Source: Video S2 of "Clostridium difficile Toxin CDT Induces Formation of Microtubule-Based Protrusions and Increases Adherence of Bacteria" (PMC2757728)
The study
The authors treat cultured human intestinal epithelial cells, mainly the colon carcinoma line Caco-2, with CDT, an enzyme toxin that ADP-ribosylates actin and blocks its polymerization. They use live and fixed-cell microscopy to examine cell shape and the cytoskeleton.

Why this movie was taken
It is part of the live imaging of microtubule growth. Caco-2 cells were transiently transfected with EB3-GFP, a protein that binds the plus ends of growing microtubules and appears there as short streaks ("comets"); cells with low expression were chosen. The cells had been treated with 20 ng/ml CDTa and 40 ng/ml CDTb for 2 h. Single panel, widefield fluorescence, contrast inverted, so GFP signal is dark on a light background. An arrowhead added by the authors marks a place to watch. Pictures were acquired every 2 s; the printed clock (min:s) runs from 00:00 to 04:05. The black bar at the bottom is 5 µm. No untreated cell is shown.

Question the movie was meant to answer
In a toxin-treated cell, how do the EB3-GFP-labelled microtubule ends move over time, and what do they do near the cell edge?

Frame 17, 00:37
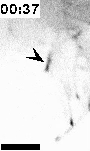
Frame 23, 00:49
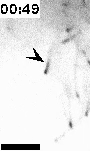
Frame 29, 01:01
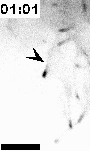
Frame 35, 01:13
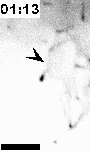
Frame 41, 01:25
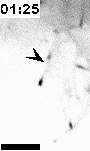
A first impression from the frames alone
One end sits at a junction with EB3 for over two minutes while three others pass it. Frames: the apex spot stays almost fixed and EB3-positive from about 00:37 to 03:01, with no clear comet arriving down its own limb, while ends coming from the neighbouring margin pass at about 00:29, 01:19 and 02:59. The stop thus seems specific to one route or one microtubule. Established: EB3 prefers freshly added lattice, so a fully paused end should lose it. Inference: the end may polymerise slowly while its lattice slides backward (a treadmill against a tether), or a capture complex may hold EB3.

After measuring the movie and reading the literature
A stopped microtubule tip keeps its growth marker
In one toxin-treated gut cell, a microtubule tip grew to a fork, stopped there for about two and a half minutes while still carrying a marker normally seen on growing tips, was passed by at least two other tips, then faded and slipped back the way it had come.

First, what cannot be said: there is no tubulin label, no EB3 exchange measurement, one cell and one stopped end. Cause is untested.

Microtubule plus ends carry EB3 while adding tubulin, and an end that stops usually loses it; pauses made by KIF21B in vitro are recognised by that loss. Here one end keeps it. A bright comet runs down the left side of a forked extension at about 7.5 µm/min and stops at the fork near frame 16. Until frame 90 it stays within about two pixels, and its creep is no more than a static spot's drift allows. No further comet comes by that limb (7.2 +/- 1.5 against 71 at the first arrival). So the first reader was right for 00:37 onward, but the founding comet is plainly visible earlier.

Three ends leave along the thin tether. Two can be followed in from the neighbouring margin and out; the first has an ambiguous origin. The fork therefore does not stop every end. Whether route or microtubule decides cannot be told from one case.

The ending was not in the note. In sharper frames EB3 falls from 2912 to 2448 to 2093 to 1832, then to background. In frames 92-101 the remnant moves back at about 4 µm/min, a slope outside all 13 windows measured during the stop, and the faint strand leading to it is then gone. Arrival, stop, fading and retreat suit a stalled or captured plus end better than an aggregate.

Results against my reading: the third passer leaves unusually bright while the apex dims, with a nearly flat sum, so a second end may have left with it; focus jumps disturb intensity; the strand was already fading. The first reader's treadmill idea lost ground, since the limb does not bow by more than a pixel. Sliding without bowing, capture, and tiny growth cycles remain. Septins bind EB1 in related protrusions, but none were imaged at this fork.

Purified microtubules with EB3 stall at barriers until catastrophe, and with CLASP2 can grow with the tip fixed, so the kind of event is known. The source paper's Fig 4B crops out the fork. Its Fig 4D reads EB3 lifetime as growth time. This end shows, once, that the two can part, and how often is unknown. The only other movie is DIC. Tubulin speckles and EB3 FRAP at forks would separate growth from capture.

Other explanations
1. Slow growth against a hold, with the lattice bowing or sliding back (0.2). The bowing test came out against it: the limb ridge at y 105-115 moves by 1 px or less (about 0.13 µm) through the stop. Sliding without bowing is untested. For: EB3 usually needs new lattice; the remnant slips back still EB3-positive.

2. Capture complex retaining EB3 without growth (0.35). For: septins bind EB1 and are cited as guiding ends into CDT protrusions. Against: the paper shows CLASP2 and ACF7 moved inward by CDT. No capture protein was imaged at this fork.

3. Growth and shrinkage cycles below resolution (0.25). For: captured myoblast ends do this. Untestable at 0.13 µm pixels and 2 s.

4. Aggregate, membrane bulb or fold out of focus (0.15). Against: formed from an arriving comet, then lost and moved back. For: EB3 is overexpressed; widefield; the second fixed spot has no seen arrival.

5. Spot fed only by passing ends (0.05). For: apex signal rises in passes 2 and 3. Against: bright between passes, frames 45-66.

6. Pass 3 is the stopped end turning the corner: unlikely as a whole, because a separate comet reaches the apex from the right and a remnant goes the other way, but partial departure of a second end is open.

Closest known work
Nearest: PMC6035287 (passages opened). In vitro, microtubules with EB3 stall at barriers until catastrophe; with CLASP2 and EB3 they can buckle, growing while the tip stays put. Same: fixed end at an obstacle, then loss. Differs: purified system, no passing neighbours.

PMC2757728 (source, opened): longer EB3 lifetime and shared tracks after CDT; EB3 presence is treated as growth.

PMC5383399 (passages opened): KIF21B pauses are recognised by loss of EB3, the opposite of this end.

PMC1971230 (passages opened): captured myoblast ends hold position by short growth and shrinkage; tubulin was followed, not EB3.

PMC5652735 (passages opened): septins bind EB1 and sit at the base of related protrusions.

PMC4829414 (title and opening only): EB cap and stability.

Left as new: one example in a toxin-treated cell of a fixed end keeping EB3 for about 150 s while others pass, and the caveat that EB3 lifetime need not equal growth time.

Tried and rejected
Limb bowing during the stop: tested, came out against (ridge moves 1 px or less). Apex creep as growth: rejected, a static spot drifts similarly. Automatic line fits to tether passes: captured by the apex spot, then found only one early low-count track; per-frame maxima were used instead. A fit for faint arrivals close to the apex was contaminated by spot glow; limb mean higher up was used. Intensity as a pure cap-loss curve: rejected because of focus jumps and passers. Repeated frames and gross bleaching: rejected. The permutation p for the retreat is not quoted because frames are not independent; the stop-phase windows are the control. Backward lattice flow: no marks to follow. The ten literature searches covered only open papers.

